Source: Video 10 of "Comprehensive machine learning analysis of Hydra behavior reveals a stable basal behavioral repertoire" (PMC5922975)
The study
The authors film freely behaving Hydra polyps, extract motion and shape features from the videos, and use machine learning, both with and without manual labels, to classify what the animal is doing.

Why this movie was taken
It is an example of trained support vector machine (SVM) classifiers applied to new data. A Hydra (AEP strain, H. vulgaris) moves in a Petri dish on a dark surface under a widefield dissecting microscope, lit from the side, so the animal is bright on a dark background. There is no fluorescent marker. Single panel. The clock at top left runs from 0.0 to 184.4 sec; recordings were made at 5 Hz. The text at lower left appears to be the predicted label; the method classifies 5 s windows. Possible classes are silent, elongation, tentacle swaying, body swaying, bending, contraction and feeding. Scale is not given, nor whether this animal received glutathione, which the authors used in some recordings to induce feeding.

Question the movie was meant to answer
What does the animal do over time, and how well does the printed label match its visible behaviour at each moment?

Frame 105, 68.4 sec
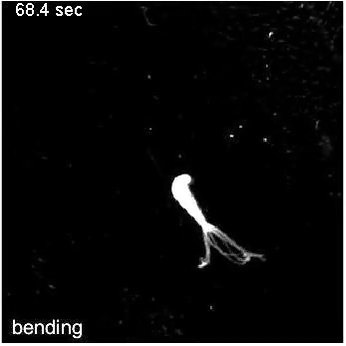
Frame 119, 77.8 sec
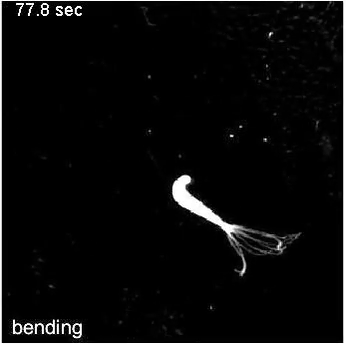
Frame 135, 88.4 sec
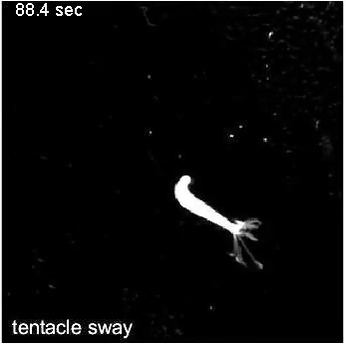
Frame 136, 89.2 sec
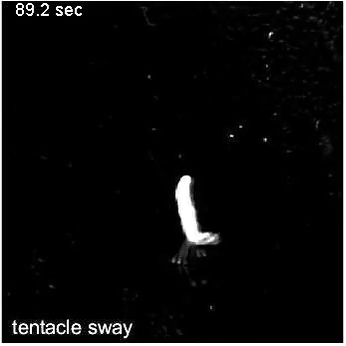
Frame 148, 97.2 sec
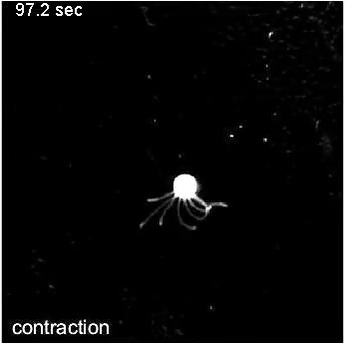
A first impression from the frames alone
Contraction erases a bend and restores the heading held before it; only the two ball-forming contractions change that heading. Seen: before the first bend (frame 88) the column points almost straight away from the foot. It then bends by about 50°, and the snap returns it close to the earlier heading (frames 136-143). Before the second bend (frames 178-183) it has a different heading, about 40-50° away. It bends off that by about 45°, and the snap restores it (frames 214-223). Heading changes last when the polyp passes through a ball (about frames 38-64 and 148-175), but the third, shallower contraction leaves it nearly unchanged. Inference: the foot attachment may set a rest axis, with bends as temporary departures from it. A body-wide volley would reset the bend, while rounding up lets the polyp choose a new axis. The notes treat each snap separately and do not describe this memory. Only two bends were seen, and the first contraction started from a column with no visible bend.

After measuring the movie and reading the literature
Contraction unbends a Hydra near its earlier direction
In 2 of 2 bends in this movie a sudden contraction straightened a bent Hydra to within about 15 degrees of where it pointed before bending, but the one testable bend in another movie overshot by about 30 degrees, so plain straightening about an attached foot is the likeliest, though untested, cause.

What is missing comes first. The idea needs many bends, a second camera and long recordings; I had two bends in one animal and one testable bend elsewhere, which came out against a close return.

A Hydra stays attached by its foot while its column leans, bends and contracts. The first reader proposed that contraction erases a bend and brings back the earlier heading, and that only contraction into a ball changes it.

The return is in the pixels, in 2 of 2 bends. I traced foot-to-head angle in every frame and averaged plateaus. Before the first bend the column points at 4 to 9 degrees; it bends to 49; the snap takes it to -5. Before the second it points at 47; it bends to -0.5; the snap takes it to 51. Scatter is 1 to 4 degrees and raw frames agree. The return lasts in 1 of 2: after the first, the animal soon balls up.

The "only balls" rule fails. Headings changed across 2 of 2 balls here, but in the first contraction a straight column swung about 50 degrees while still 59 px long, as long as in the restoring contractions (52 to 61 px). In Video 11 a column near -65 bends to -41, and a partial contraction throws it to about -97: the bend is undone, but the old heading is overshot by about 30 degrees. So partial contractions kept heading in 2 of 4 cases. In Video 18, 35 of 42 initial-contraction clips end more compact and 7 do not; 11 of 11 that start bent end straighter, though rounding and selection inflate this. Videos 1, 4 and 5 could not test the return.

Seen: in 3 of 3 measured bends the contraction reverses the bend. Untested: why. The simplest account is that shortening all sides straightens the column about its foot, with no stored axis. It does not explain the swing of the unbent column in the first contraction. A rival is two favoured headings: each bend ended near the heading held on the other side of the intervening ball, about 0 and 48 degrees.

The source paper, in the passages and Figures 1 and 3 opened, does not report heading; it rotates animals upright before analysis. The nearest paper opened models Hydra head orientation as persistent, without bends or contractions in the passages read. The most relevant mechanical model could not be opened. What is left as new is a small set of angles from one polyp.

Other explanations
1. Two favoured headings, about 0 and 48 degrees. FOR: bend 1 ends at 49, the heading after the next ball is 47; bend 2 ends at -0.5, near the heading before bend 1 (4-9). Alternation would give the same two 'restorations'. AGAINST: the first heading (157) does not fit; lamp direction in the image is not given. Not separable with 2 bends. ~13%.
2. Projection: tilt read as rotation. FOR: one overhead camera; hooked base in bends; ball angles scatter (SD 20). AGAINST: effects are large on long columns. Needs a second camera, so untested; as sole cause ~9%.
3. A stored rest axis at the foot, reset only by a ball. FOR: 2 of 2 bends here. AGAINST: first contraction here and Video 11 (2 of 4 partial contractions). ~8%.
4. Other active reorientation during contraction, e.g. foot or peduncle tilt. FOR: basal segment shifts before the Video 11 snap; unbent column swings in the first contraction. AGAINST: bend 1. ~4%.
5. Tracking artefact. AGAINST: eye agreement, stable background. ~1%.

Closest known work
Nearest opened: PMC11449437 (passages), which measures foot-to-hypostome angle in Hydra vulgaris and models head orientation as a biased correlated random walk with persistence. Same: heading measured and persistent. Differs: in the passages read, headings are not sorted by bend or contraction. Left as new: only the numbers for 2 bends (plus 1 overshoot) before and after a snap.
PMC5922975 (source, opened): same behaviours; heading normalised away.
PMC7452734 (opened, passages): contraction-burst neurons and ectodermal muscle. Same: the effector assumed here. Differs: no heading found.
PMC10770230 (opened, passages): review listing bending, swaying, contraction; no heading found.
PMC3882753 (opened): spontaneous contraction; no match for bend or direction.
PMC10089167 (biomechanical model of contractile behaviours, seen in a reference list): not in the open collection, unread, and possibly the closest.
From memory, unchecked: early accounts (Trembley; Jennings) of an attached Hydra contracting and extending in a new direction, which would cover the 'ball, then new heading' half.

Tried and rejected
Ellipse orientation replaced by a geodesic foot-to-head angle because ellipse angles flip in balls. Frame duplication and drift rejected. Basal direction as predictor of the post-snap heading: near in Video 11, close in bend 2 (55 against 51), fails in bend 1. Video 11 bends not used: f294-302 (curvature changes but the chord hardly moves; head/foot swaps occur elsewhere in that track) and f374-392 (chord about -38 to -70, landing from a somersault, so no pre-bend heading on that foothold). Video 5, a straight column contracting to a ball, was only looked at, not measured; it is a control still to be run. Seven searches found no report of heading restoration; a guessed id was the wrong paper and is not used.

